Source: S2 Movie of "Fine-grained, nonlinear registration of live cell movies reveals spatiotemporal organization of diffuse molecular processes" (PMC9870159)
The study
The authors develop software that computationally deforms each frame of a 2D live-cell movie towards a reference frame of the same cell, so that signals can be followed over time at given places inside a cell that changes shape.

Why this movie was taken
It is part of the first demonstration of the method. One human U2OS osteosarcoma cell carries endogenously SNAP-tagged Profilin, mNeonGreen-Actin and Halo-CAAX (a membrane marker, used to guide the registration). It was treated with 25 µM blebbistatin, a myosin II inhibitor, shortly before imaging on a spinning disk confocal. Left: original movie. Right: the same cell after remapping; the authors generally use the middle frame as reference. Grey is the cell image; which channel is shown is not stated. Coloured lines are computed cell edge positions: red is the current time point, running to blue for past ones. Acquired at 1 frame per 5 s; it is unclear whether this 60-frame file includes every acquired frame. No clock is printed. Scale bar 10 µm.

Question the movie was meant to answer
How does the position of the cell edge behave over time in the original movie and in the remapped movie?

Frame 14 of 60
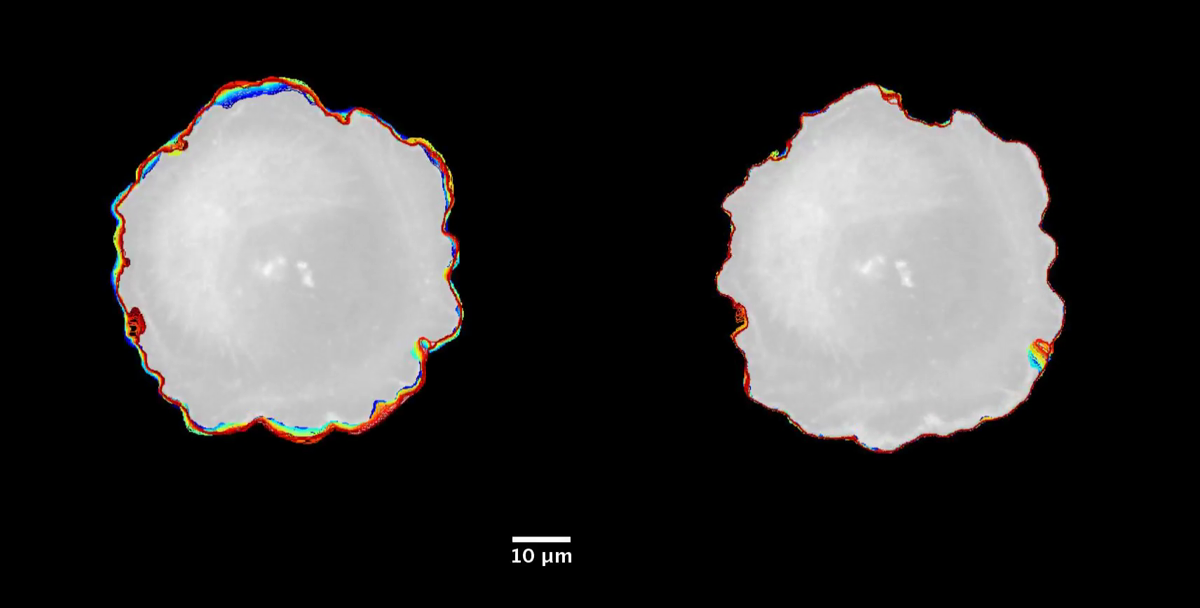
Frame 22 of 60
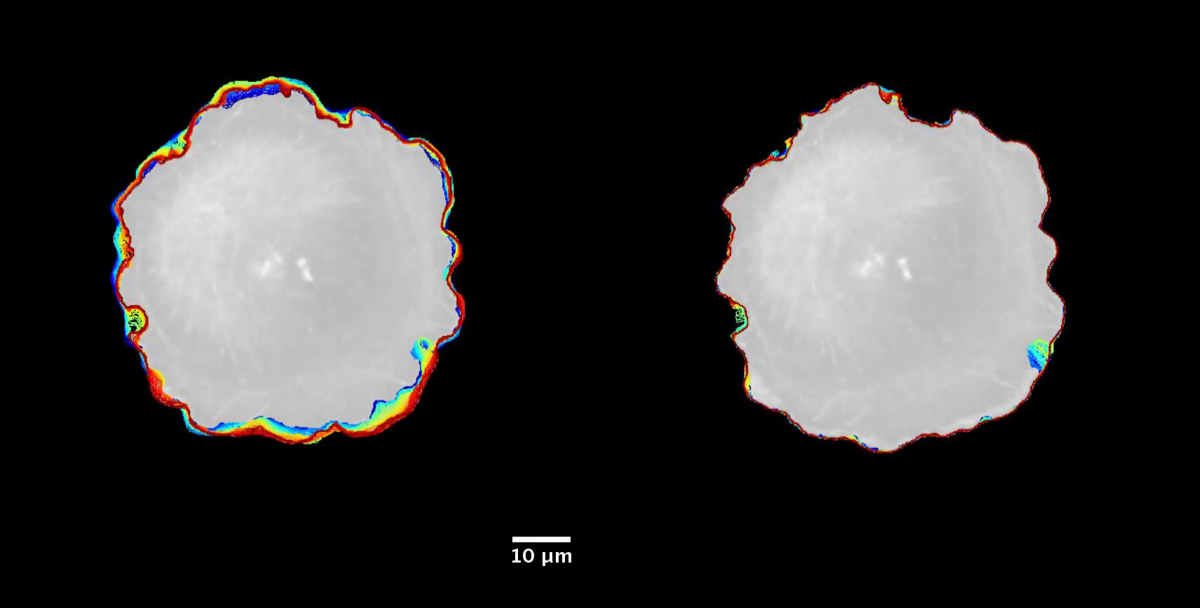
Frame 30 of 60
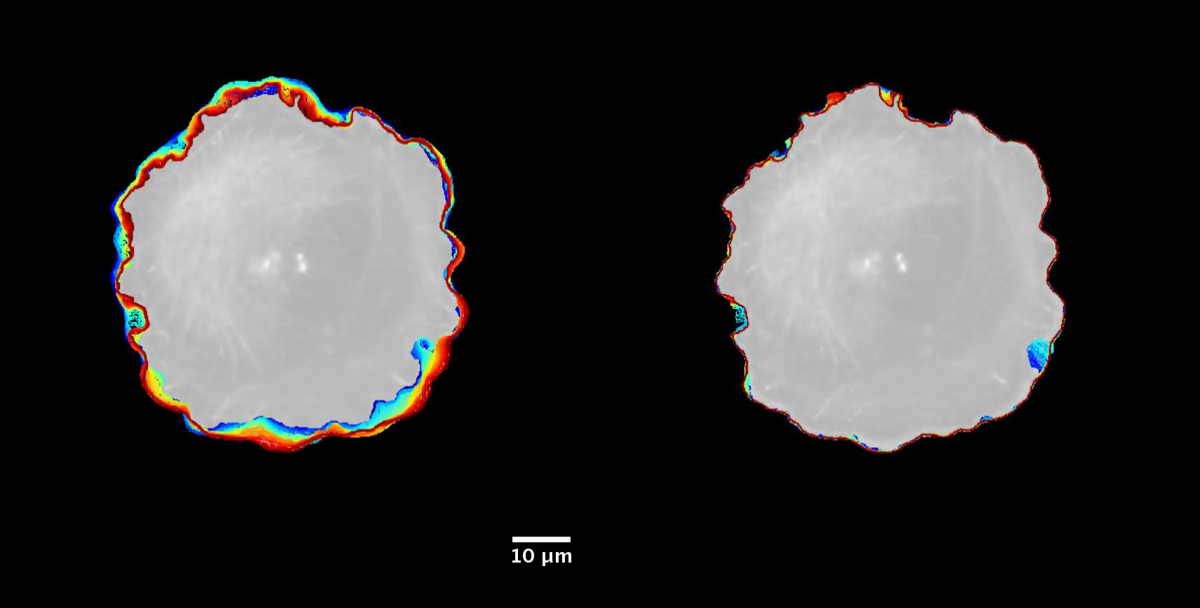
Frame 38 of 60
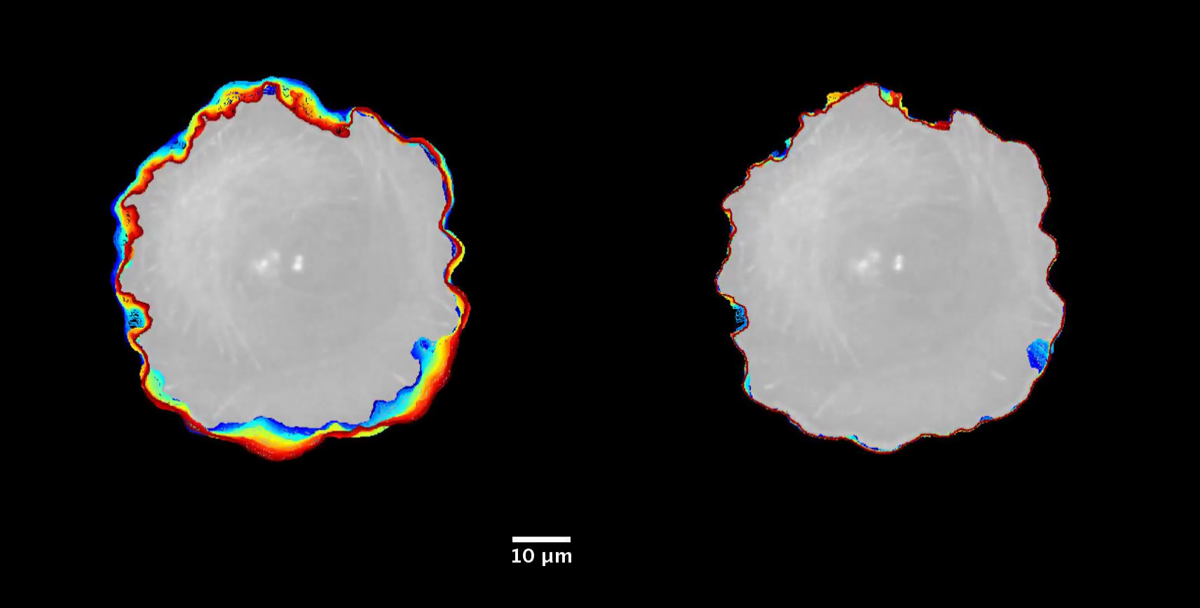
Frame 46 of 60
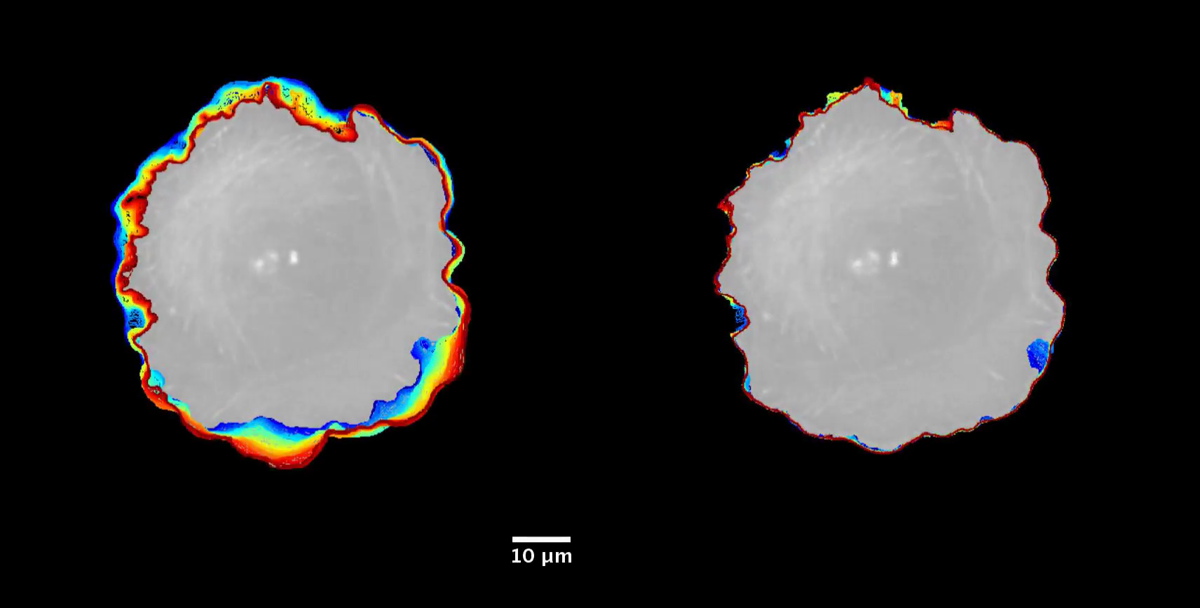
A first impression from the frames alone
Protrusion travels along the margin, and the edge behind it slips back. Seen: the most active site moves in order. It is at the step between the bottom and lower-right lobes around frames 12-14, along the lower-right flank by 19-24, at the filled notch by 26-30, and on the side of the lobe at 41-60. From about frame 34 the stretch it left slips inward. The bottom lobe broadens the other way: its tip shifts left and its left flank widens late. The two growth zones therefore diverge from a region that goes quiet and retracts. Established: actin nucleators and their upstream signals can form excitable waves that run sideways along an edge and leave a refractory zone. Inference: the one-sided shape may grow from diverging lateral waves rather than from one stable front. The notes describe protrusion passing between sites but not this ordered direction or the refractory-like wake. Lobes firing independently could look similar in a single cell.

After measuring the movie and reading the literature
One flank's edge growth shifts sideways
In one drug-treated human cell becoming lopsided, outward growth on the lower-right edge shifted sideways over about 20 minutes and the spot it left slipped back about one micrometre, but no opposite drift of the bottom lobe was shown and a second cell did not clearly repeat it.

The claim is that outward growth travels along the lower-right edge of a cell breaking symmetry under blebbistatin, that the edge behind it retracts, and that the bottom lobe grows the opposite way. It holds in part: on one of two wings, in one of two cells measured.

Three tests came out against a general wave. Edge velocity shows no clear lagged peak between neighbouring positions. The bottom lobe as a whole shows no order (p 0.70), although its peak shifts left between frames 41 and 46. In the second cell, S3, a hand-picked sector looked ordered, but after allowing for window choice it is not unusual (p 0.40). Controls without drug and regulator perturbations are not available here.

What is seen: coloured lines hide the edge in S2, so I measured it in S1, the same cell without overlay. The mean time of advance moves from frames 17-22 at 60-70 degrees to 34-42 at 10-25 degrees. This survives five segmentations and three centres, and rim actin gives the same order after fading is normalised. Surrogate p is 0.008 for this sector, 0.026 across the front, and 0.05 across the whole cell, so chance order remains possible. The edge at 62-67 degrees peaks at frames 20-23 and slips back 0.8-1.2 um; another stretch at 82 degrees slips after frame 43.

Details need correction. The notch closes at about frames 7-17, together with the flank burst, not at 26-30. Slip begins near frame 20, not 34. At the far left, activity runs toward the bottom lobe.

My reading is a broad front that ignites at several sites almost together, stalls in its middle and continues as two lobes, the right one drifting at about 2.5 um/min. That clock is inferred, since Fig 1 spans 21 minutes over the 60 frames. Excitability and refractoriness are untested.

The paper plots these contours in Fig 1c and summed displacement in Fig 7a; Fig 3 samples arcs in another cell. The passages read do not describe lateral order or wake. The nearest opened paper already describes self-limiting waves at lamellipodium edges and proposes lateral expansion. What is left is a modest single-cell instance; an all-frame kymograph in many cells with a WAVE or Rac reporter would decide it.

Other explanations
1. Independent lobes firing and stopping in a chance order, about 22%. For: patchy kymograph with three early sites; whole-cell p only 0.05; S3 no better than chance; other windows in both cells reach |rho| 0.8-0.9. Against: sector p 0.008, and rim actin gives the same order.
2. True lateral excitable wave with a refractory wake, about 12%. For: rho -0.95, ordered rim actin, slip behind. Against: no lagged velocity peak, overlapping ignitions, no order on the left wing, no re-firing from which refractoriness could be measured. Positive-lag skew of the actin correlation is not proof, since slow fading gives it too.
3. Segmentation, bleaching or coordinate artefact, about 3%. Visible grey falls 204 to 173, but five segmentations, three centres and three actin normalisations keep the order. The 72-77 deg slip could be threshold-made. Actin streaks appear stationary by eye, against stage drift.
4. Adhesion or tension alone: edge hanging between anchored lobes, about 3%. Compatible with the stationary streaks; adhesion and tension not measured.

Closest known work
Nearest opened: PMC8185649 (passages). WAVE complex propagates as linear waves at lamellipodium edges through an excitable circuit with negative feedback; the authors propose laterally expanding nucleation zones and self-straightening lamellipodia. Same: sideways spread, filling of lagging edge, self-limitation. Differs: nucleator imaged, mainly neutrophil-like cells, no blebbistatin symmetry breaking in the passages read. Left as new: only the order, approximate speed and slip-back in this one blebbistatin-treated U2OS cell.
Abstract only: PMC3305346, curvature waves along the boundary of Dictyostelium, about 35 um/min, more than ten times faster; PMC7380942, propagating Rho GTPase waves linking protrusion and retraction; PMC6413885, excitable cortical waves organising protrusions; PMC5923236, heterogeneous protrusions along the edge, relevant to the independent-lobe rival.
Lomakin et al. 2015, the protocol reference, was searched for and not found in the open set, so not read. Lateral protrusion waves in spreading fibroblasts and PtK1 cells, and splitting or pivoting fibroblast lamellipodia, are leads from memory only.

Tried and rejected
Went against the reading: velocity cross-correlation, no clear lagged peak; order test on the bottom lobe negative (p 0.70), rim actin there inconsistent (rho 0.0, 0.12, 0.57); S3 repeat withdrawn after the look-elsewhere test (p 0.40); S1 whole-cell look-elsewhere only p 0.05, and number of strongly sloped windows p 0.07; other windows reach |rho| 0.8-0.9 in both cells; inward-running activity at 120-150 deg; 72-77 deg slip threshold-dependent. Actin lag correlation rejected as proof because slow fading gives the same skew. First kymograph script failed on a scale-bar lookup, rerun in a check.

